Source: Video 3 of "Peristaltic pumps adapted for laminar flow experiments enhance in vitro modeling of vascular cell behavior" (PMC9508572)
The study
The authors attach home-made dampeners to a commercial peristaltic pump, whose rollers touch the tubing intermittently, and test how fluid moves through the culture chamber and how cultured human endothelial cells respond to different kinds of flow.

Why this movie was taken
It is the no-dampener condition of a pair of movies checking fluid movement at the level of the cells. Human umbilical vein endothelial cells (HUVECs) were cultured in a flow chamber slide (2.5 × 10^5 cells per slide) in full culture medium, with the pump as purchased. Single brightfield view; no fluorescent marker is described, and the paper does not explain the small red spots in the frames. The pump was slowed to 4.4 mL/min (experiments use 15.9 mL/min) so liquid movement is easier to see. Filmed for 20.03 s at about 30 frames per second; no printed clock. Scale bar 275 µm. The main text numbers these videos differently from the captions.

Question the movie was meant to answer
How does the fluid over the cells move through time when the pump runs without dampeners?

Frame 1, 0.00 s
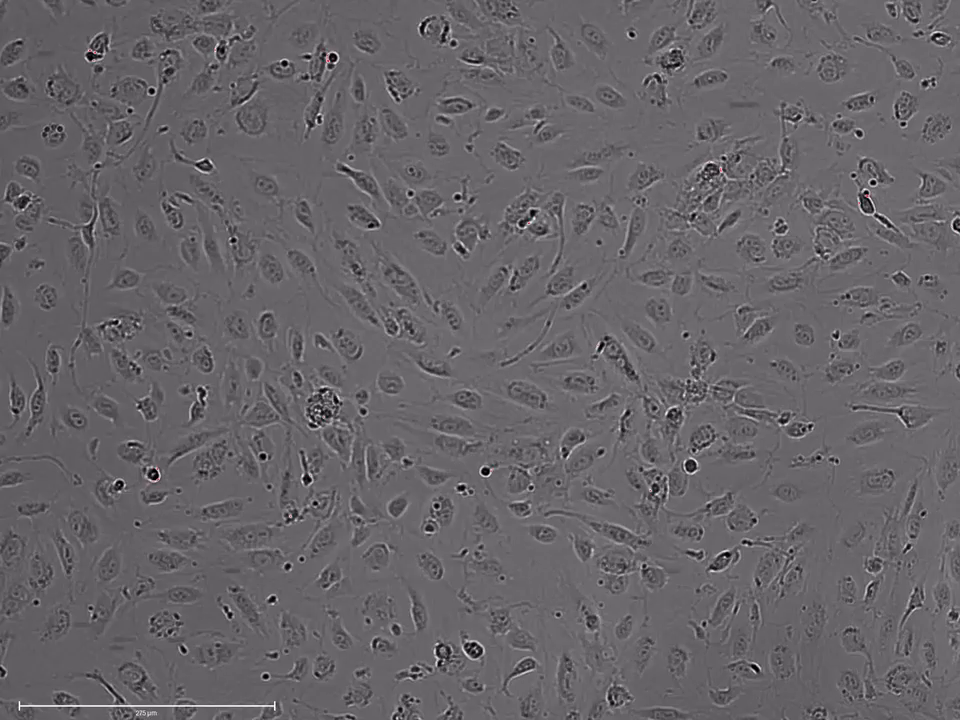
Human umbilical vein endothelial cells line the floor of this flow chamber, standing in for the inner surface of a vessel. In a vessel, endothelium feels blood drag as shear stress through junctional complexes, ion channels, the glycocalyx and the cytoskeleton. Other work shows that sustained one-way flow tends to align these cells and quiet inflammatory signalling, while disturbed or reversing flow tends to do the opposite, so the time course of fluid motion is part of the stimulus. Here the pump's rollers squeeze the tubing intermittently with nothing to smooth the pulses, and loose particles in the medium can report how the fluid moves.

The cells are attached and spread, with thin, low-contrast cytoplasm around oval nuclei. Their long axes point in different directions from one neighbourhood to the next, so the layer shows no common flow alignment. Some cells are stressed or dying: small, rounded, refractile bodies sit among the spread cells, and one large granular, vacuole-filled cell is probably degenerating. A few faint, short streaks may be particles blurred by motion, but one frame cannot establish flow or its direction. The small coloured spots sit on the most refractile bodies and are probably camera saturation, not a stain.

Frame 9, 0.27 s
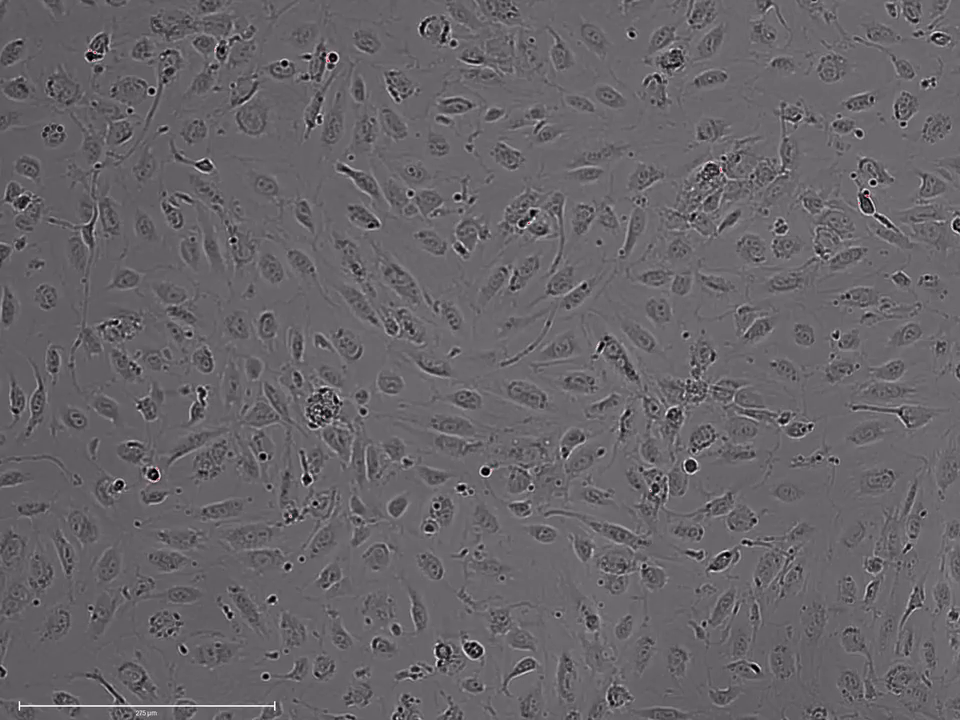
Fluid is moving steadily rightward over the endothelium, the direction I will call downstream, while the cells stay anchored. Several small particles can be followed from the start through 0.27 s, each advancing along a straight line, many at about 1.0–1.5 mm/s. The short streaks of the first moment are such particles blurred during the exposure. Those that move slowest and look crispest probably lie close to the cells, because fluid slows toward a wall, whereas the fainter, longer streaks probably lie higher and move faster.

Because even the slowest tracked particles keep drifting at about 1 mm/s, forward drag probably reaches the cell surface, and nothing here suggests a lull between roller strokes. Every nucleus and cell border keeps its place. The rounded, refractile bodies also hold still, so they are probably stuck to the layer.

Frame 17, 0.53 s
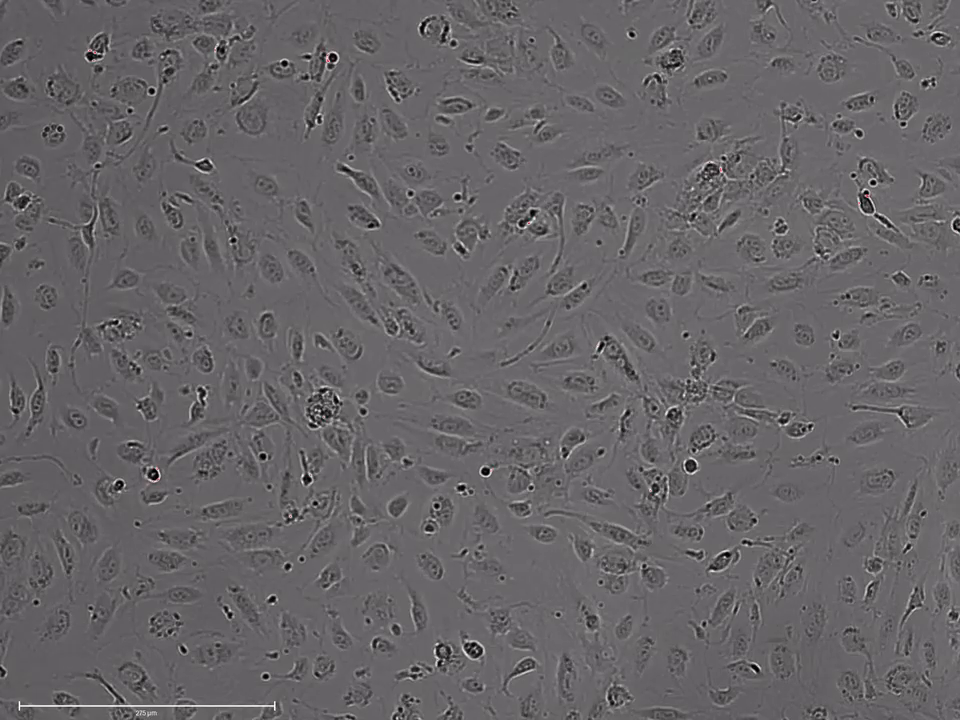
Fluid keeps moving downstream over the endothelium, and the layer shows no visible response. The recorded picture barely updates between 0.27 and about 0.40 s, so the apparent stillness there is not a lull. From 0.40 s onward several particles can again be followed, moving rightward at about 1.0–1.6 mm/s, much as before. Forward drag on the cells therefore probably continues through this interval.

Cell borders, nuclei, thin processes and the rounded bodies all keep their places, so this drag is too weak to dislodge or visibly bend them as it continues. That further supports the rounded bodies being stuck to the layer. Stillness is also expected of the cells themselves: in other work endothelial ion channels respond to shear quickly, which brightfield would not show, whereas realignment of the cytoskeleton takes hours.

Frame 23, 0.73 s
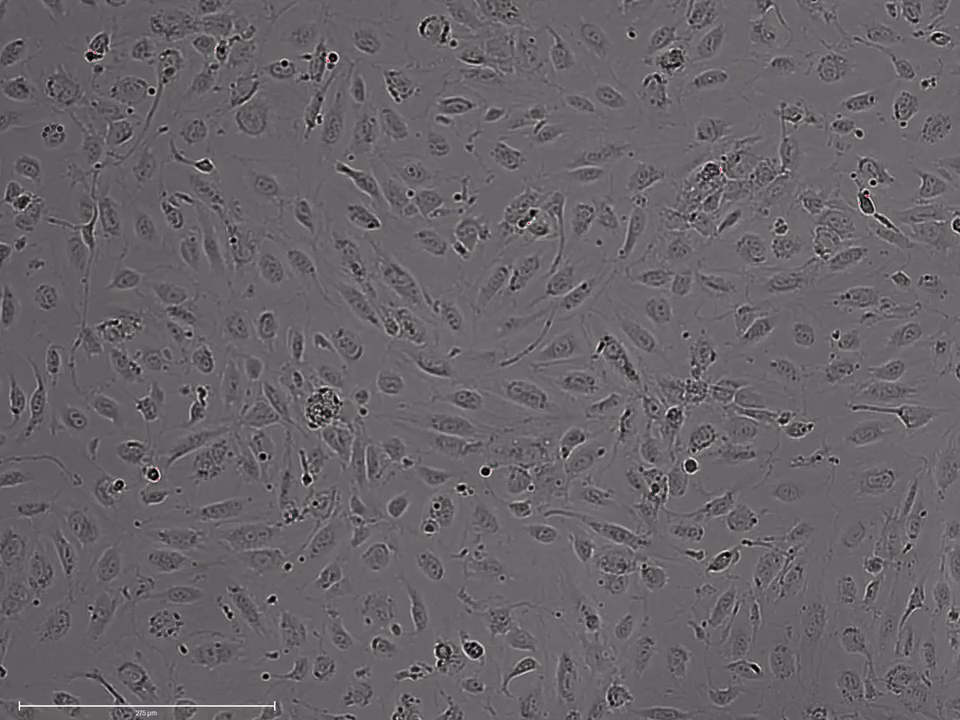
Forward flow over the endothelium continues without a pause. Several particles travel rightward along parallel paths at roughly 1.0–1.8 mm/s through 0.73 s, so the cells are probably under continuous one-way drag. The range of speeds fits particles riding at different heights, slower toward the cells, although their heights are not measured.

The endothelial layer itself shows no visible change. Nuclei, borders, long thin processes and the rounded, refractile bodies keep their places, so the attachments of both healthy and dying cells hold against this steady load. No shared shift of the layer suggests that a pressure pulse is moving the chamber floor or pulling the cells out of focus.

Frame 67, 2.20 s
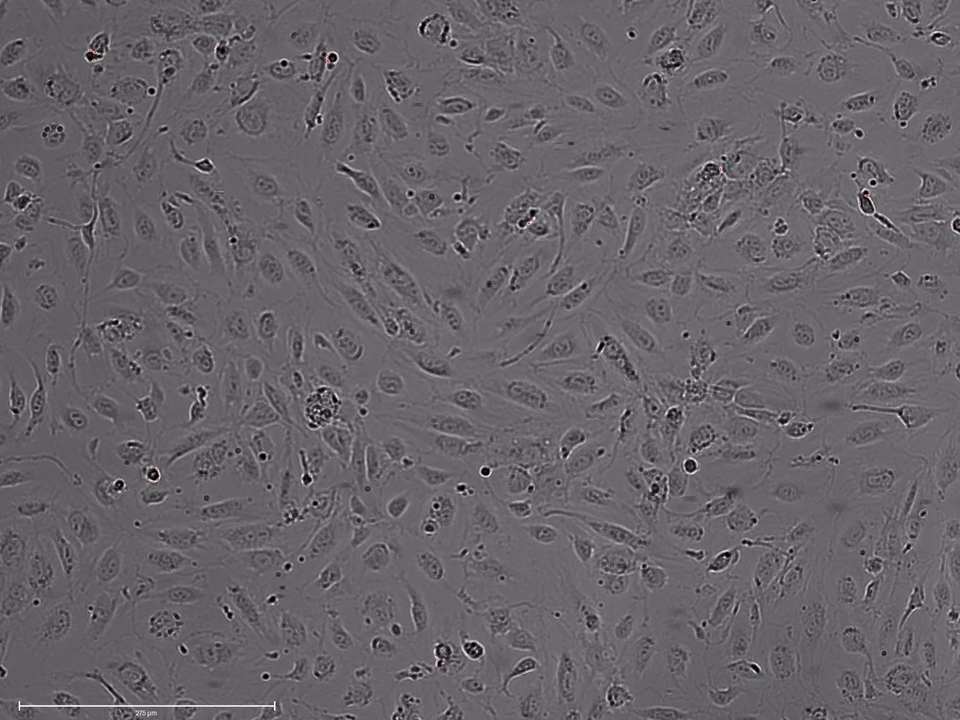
The forward flow over the endothelium fades and almost stops by 2.20 s, the first sign of the uneven delivery expected from an undamped roller pump. Particles near the cells drift downstream at about 1–2 mm/s through 1.7 s. One small particle then slows from about 0.7 mm/s at 2.0 s to below 0.1 mm/s at 2.20 s, so the drag on the cells probably collapses within a few tenths of a second. Many soft, dark bodies higher in the fluid, previously smeared beyond detection, now look compact or only slightly drawn out across the whole layer.

One cell reports this loss of drag directly. The large granular cell springs back upstream, by about 0.4 µm at 2.00 s and 0.8 µm at 2.20 s, as if forward flow had been holding it leaning downstream. The flat, spread cells around it do not move measurably, perhaps because they stand up less into the stream.

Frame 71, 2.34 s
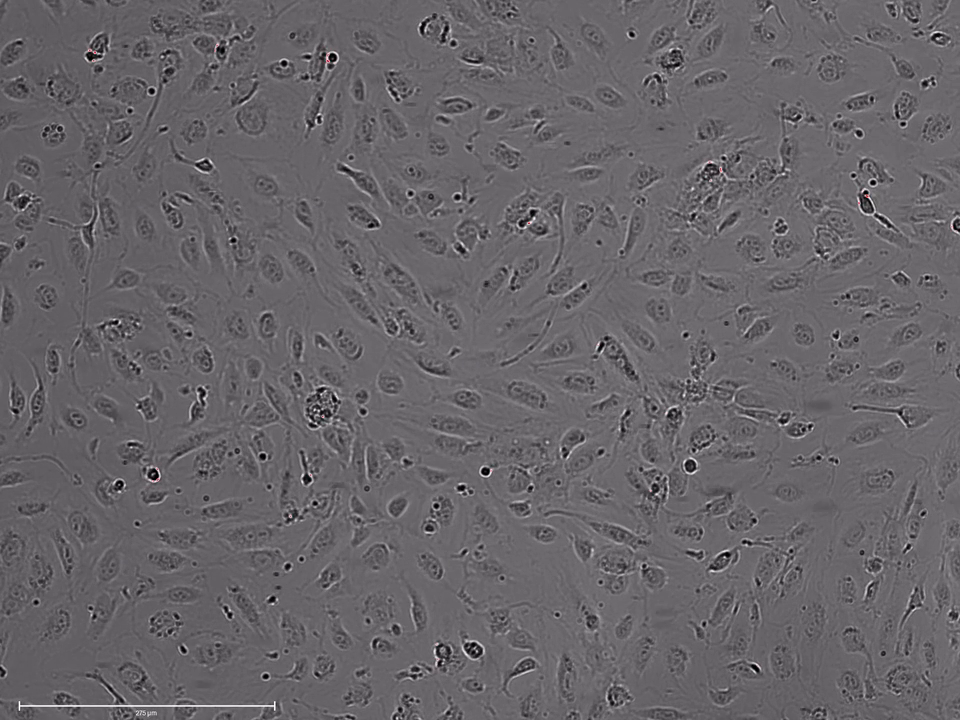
The fluid over the endothelium finishes its forward drift and then runs backward, so the drag on the cells probably reverses weakly within about a tenth of a second. Several suspended, out-of-focus particles keep their spacing while shifting together downstream by roughly 50 µm after 2.20 s, and look most compact at 2.24–2.27 s, near their turning point. By 2.34 s the same pattern has moved about 60 µm upstream, stretched along the axis of motion, roughly 0.9 mm/s. A small particle close to the cells shifts only about 2 µm upstream, as expected where the wall slows the fluid.

The apparent lull is thus part of a back-and-forth stroke. The likely cause is a roller releasing the tubing, which re-expands and draws fluid back. The spread cells stay anchored, so the chamber itself did not shift, while the large granular cell now sits about 1 µm upstream of its position under forward flow.

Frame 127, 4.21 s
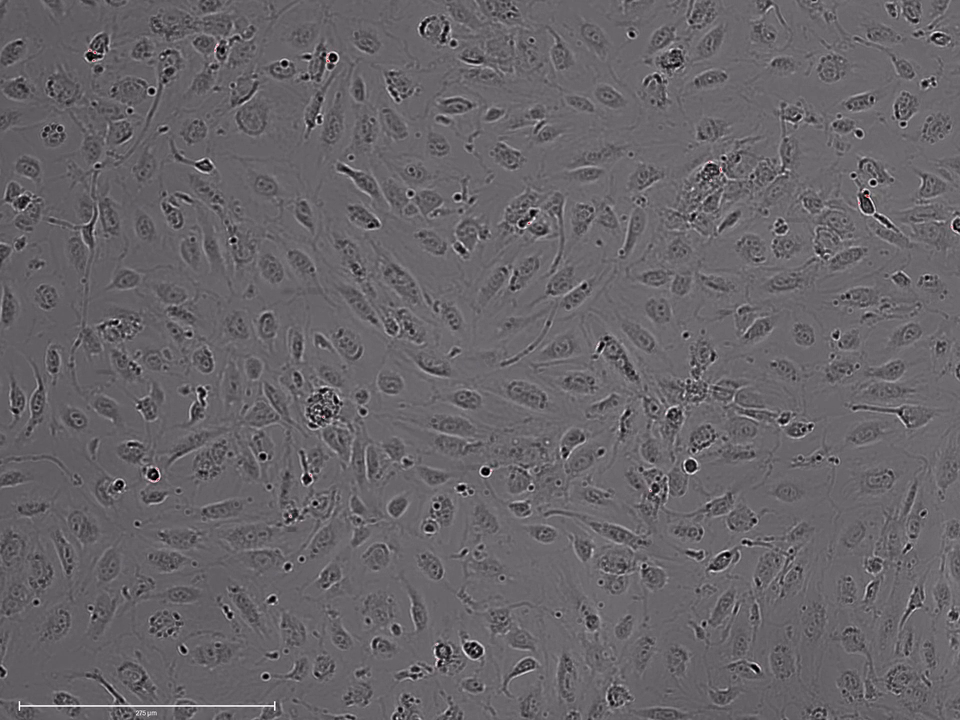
The fluid over the endothelium stops a second time and then returns to sustained forward flow. Backflow carries the suspended bodies upstream until about 2.40 s, where they are compact again, roughly 110 µm from their turning point. By 2.47 s they are drawn out and fading as the fluid restarts. A particle close to the cells then accelerates downstream, from about 0.1 mm/s at 2.47 s to about 0.5 mm/s by 2.67 s, so forward drag builds over several tenths of a second. The large granular cell leans back downstream over the same time and has recovered by about 2.9 s.

From 3.0 through 4.21 s, particles near the cells keep moving downstream at about 1–2 mm/s with no further stop or reversal. Higher fluid is probably much faster: at 4.4 mL/min, a channel of a few square millimetres (my assumption) would carry it at tens of millimetres per second. Spread cells stay put.

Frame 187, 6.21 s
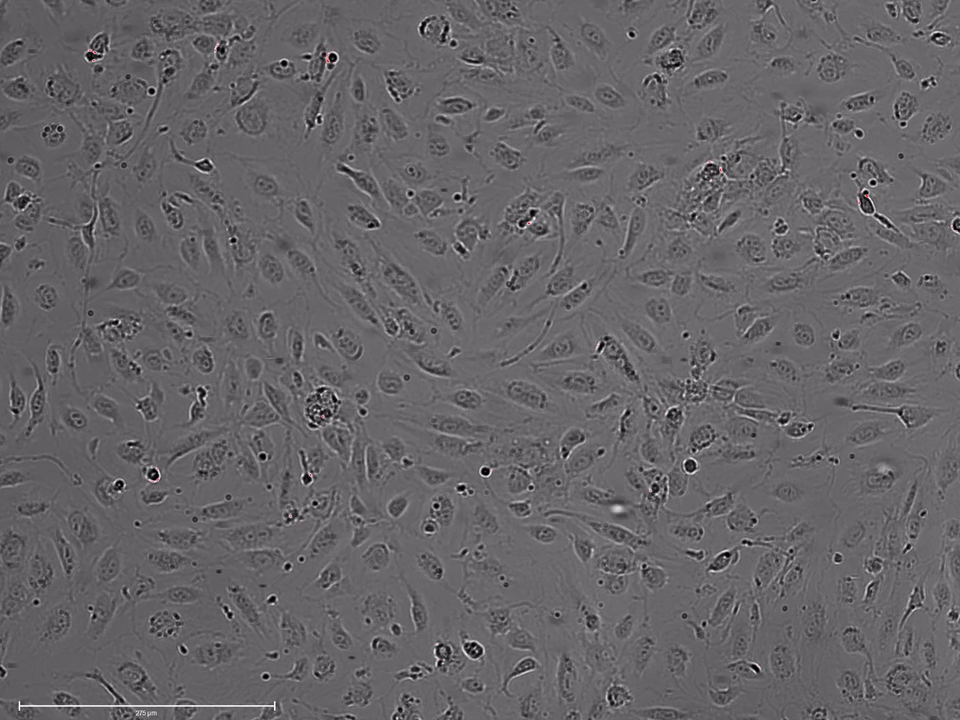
The fluid over the endothelium has slowed, stopped and run backward by 6.21 s, so the event near 2.2 s was not a one-off. Particles near the cells move downstream at about 1–2 mm/s until about 5.7 s, then fade to roughly 0.3 mm/s by 5.9 s. At 6.01 s many suspended bodies look compact, marking the first stop. They then travel upstream together: one large, out-of-focus body covers about 240 µm by 6.21 s, at up to 2 mm/s, and is compact again as it nears the second stop. Small, crisp particles close to the cells shift back only about 3–6 µm, so reversed drag at the cells is probably weak.

The two events are about 3.8 s apart with no other between them, which fits one roller handover per event. The large granular cell again springs about 1 µm upstream as forward drag is lost, while nuclei and borders of spread cells hold their places.

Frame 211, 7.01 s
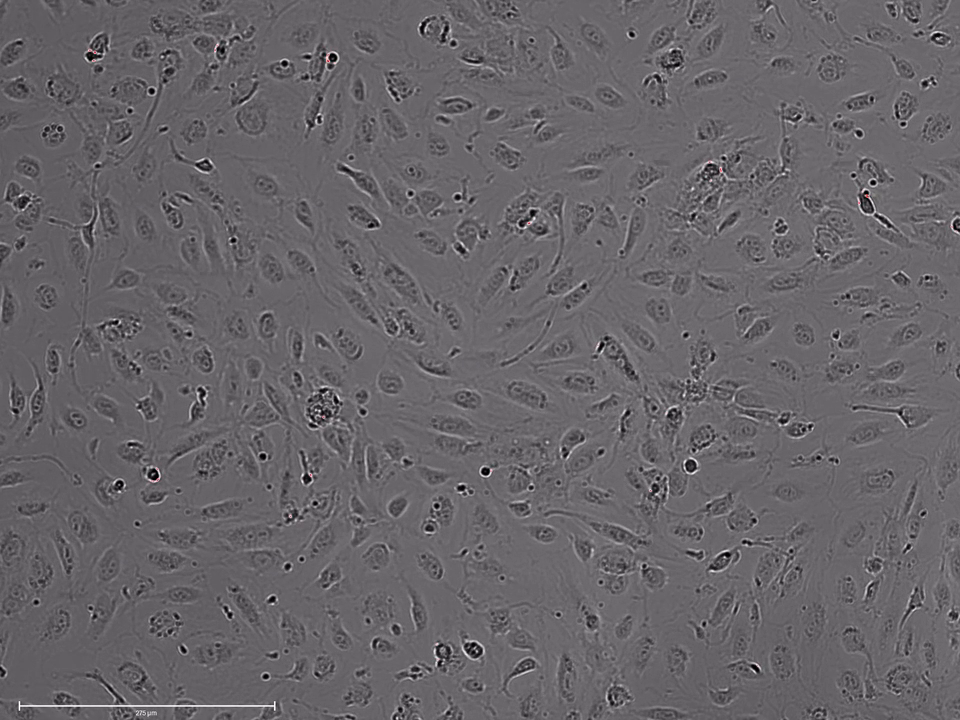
Forward flow over the endothelium restarts, ending the second roller event. By 6.28 s the large suspended body that had run upstream is a long smear well downstream, so the fluid above the cells turned within less than a tenth of a second. A small particle close to the cells, in the central region, lags: it moves about 4 µm by 6.28 s and 12 µm more by 6.34 s, then speeds up to about 0.5 mm/s by 6.54 s. Other particles near the cells reach about 1 mm/s near 6.7 s. Forward drag therefore rebuilds over roughly 0.4 s at the cell surface, more slowly than one would judge from the bodies above.

The large granular cell is pushed back downstream over the same period and is in its forward-flow position by 7.01 s, so it behaves like an elastic tether loaded by drag. Nuclei, borders and thin processes of the spread cells keep their places.

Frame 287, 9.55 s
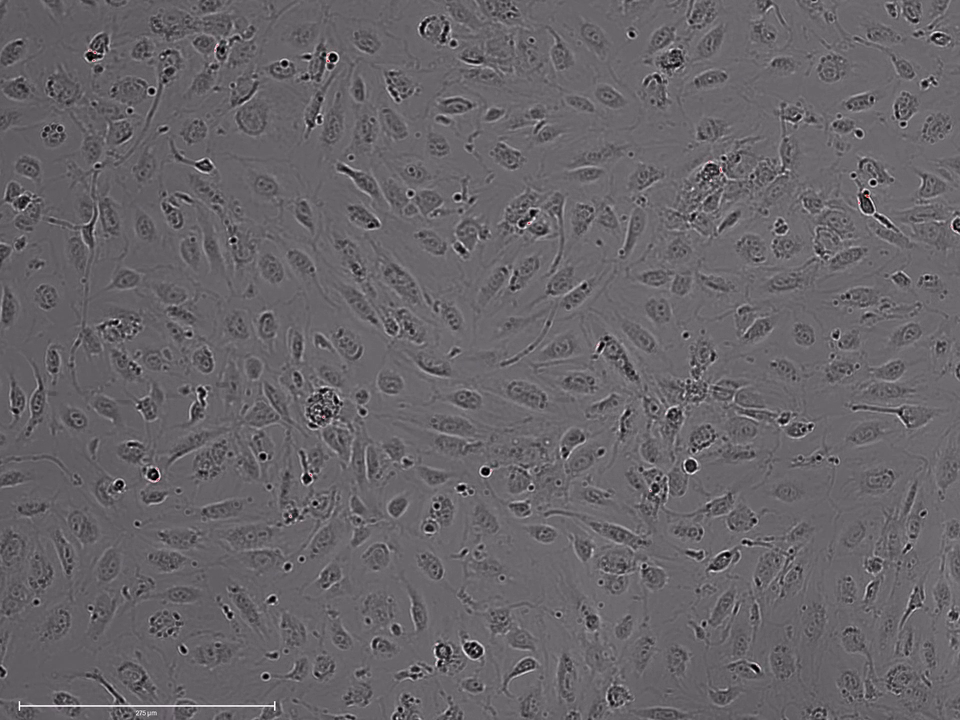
The fluid over the endothelium keeps moving forward throughout this interval, as expected between roller events. Particles near the cells can be followed downstream almost continuously, mostly at about 1–2 mm/s, and none stops or turns back. Fainter smears pass along the same axis and probably mark faster particles higher up. Soft bodies like those of the last event do not reappear in compact form.

A rhythm of one event every 2 s would have interrupted the flow near 8.0 s, when particles are still streaming, so the spacing is about 3.8 s and another event is due near 10 s. For the endothelium this means long stretches of unbroken one-way drag between disturbances.

The cells and attached debris hold their places, and the large granular cell stays in its downstream-leaning position, which suggests that drag on it is also roughly steady.

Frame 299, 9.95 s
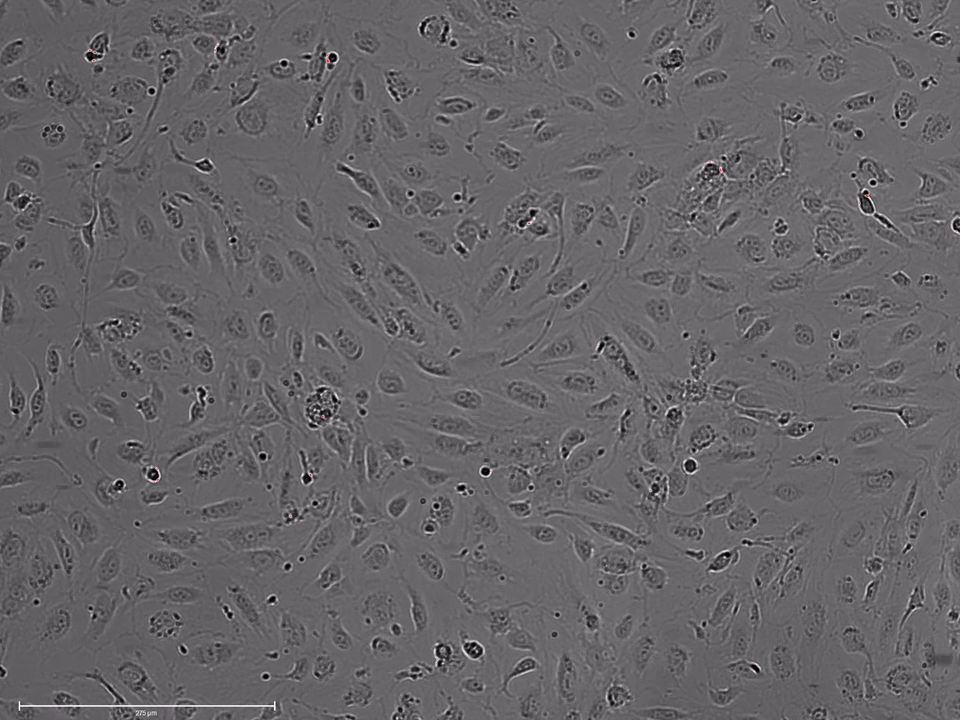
The forward flow over the endothelium fades, stops and reverses a third time, close to when a roughly 3.8 s rhythm predicted. Particles close to the cells have already slowed to about 0.3 mm/s by 9.68 s and come to rest near 9.81 s, when many suspended bodies above them look nearly round. Backflow then gathers speed: one soft body moves about 15 µm upstream by 9.88 s and roughly 110 µm more by 9.95 s, about 1.7 mm/s at its height, where it is drawn out along the axis of motion. Particles nearest the cells move back only about 2 µm.

The same slow, stop and reverse sequence as in the two earlier events supports a repeating roller stroke. The large granular cell begins to spring upstream near 9.6 s and has moved about 1 µm by 9.95 s, while nuclei and borders of the spread cells stay put.

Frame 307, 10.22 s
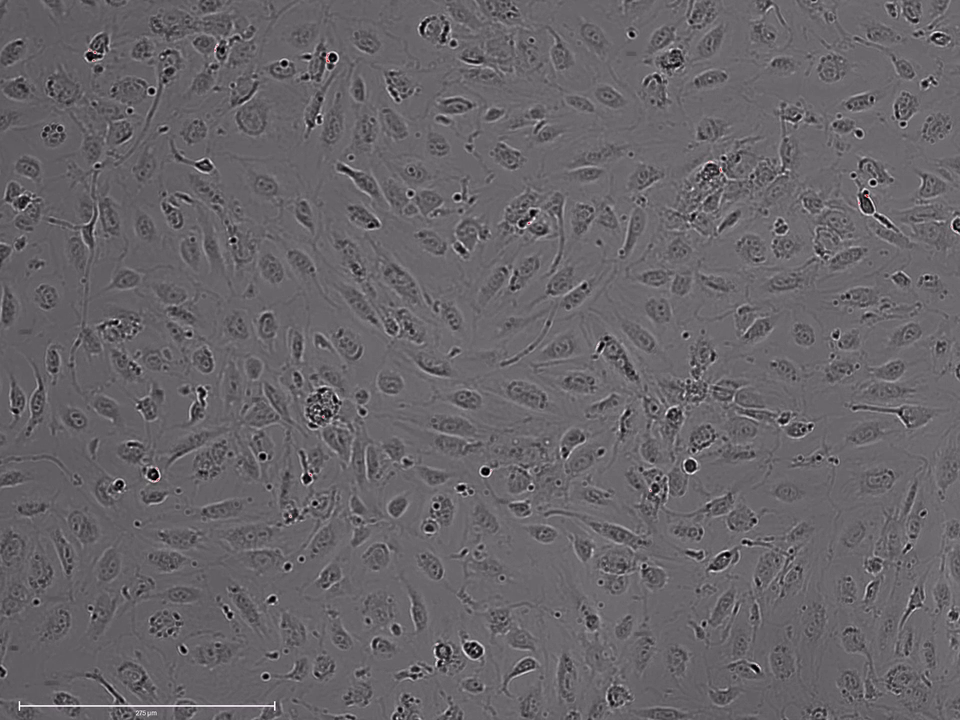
The fluid over the endothelium completes its backflow, stops a second time and restarts forward. The smears at 9.95 s become compact bodies at 9.98–10.02 s, about 230 µm upstream of where the clearest one turned near 9.81 s, so each roller event is a double reversal rather than a simple pause. By 10.08 s the bodies are stretched and fading. A small particle close to the cells has then begun to move downstream, and it speeds up to about 0.2 mm/s by 10.15 s and 0.45 mm/s by 10.22 s. The restart is therefore visible near the cells, and forward drag on them is still building.

The same particle moved back only about 3 µm during backflow, so reversed drag at the cells was probably a small fraction of the forward drag. Tubing recoil remains the likely cause. Spread cells stay anchored, while the large granular cell has been pushed only part of the way back downstream.

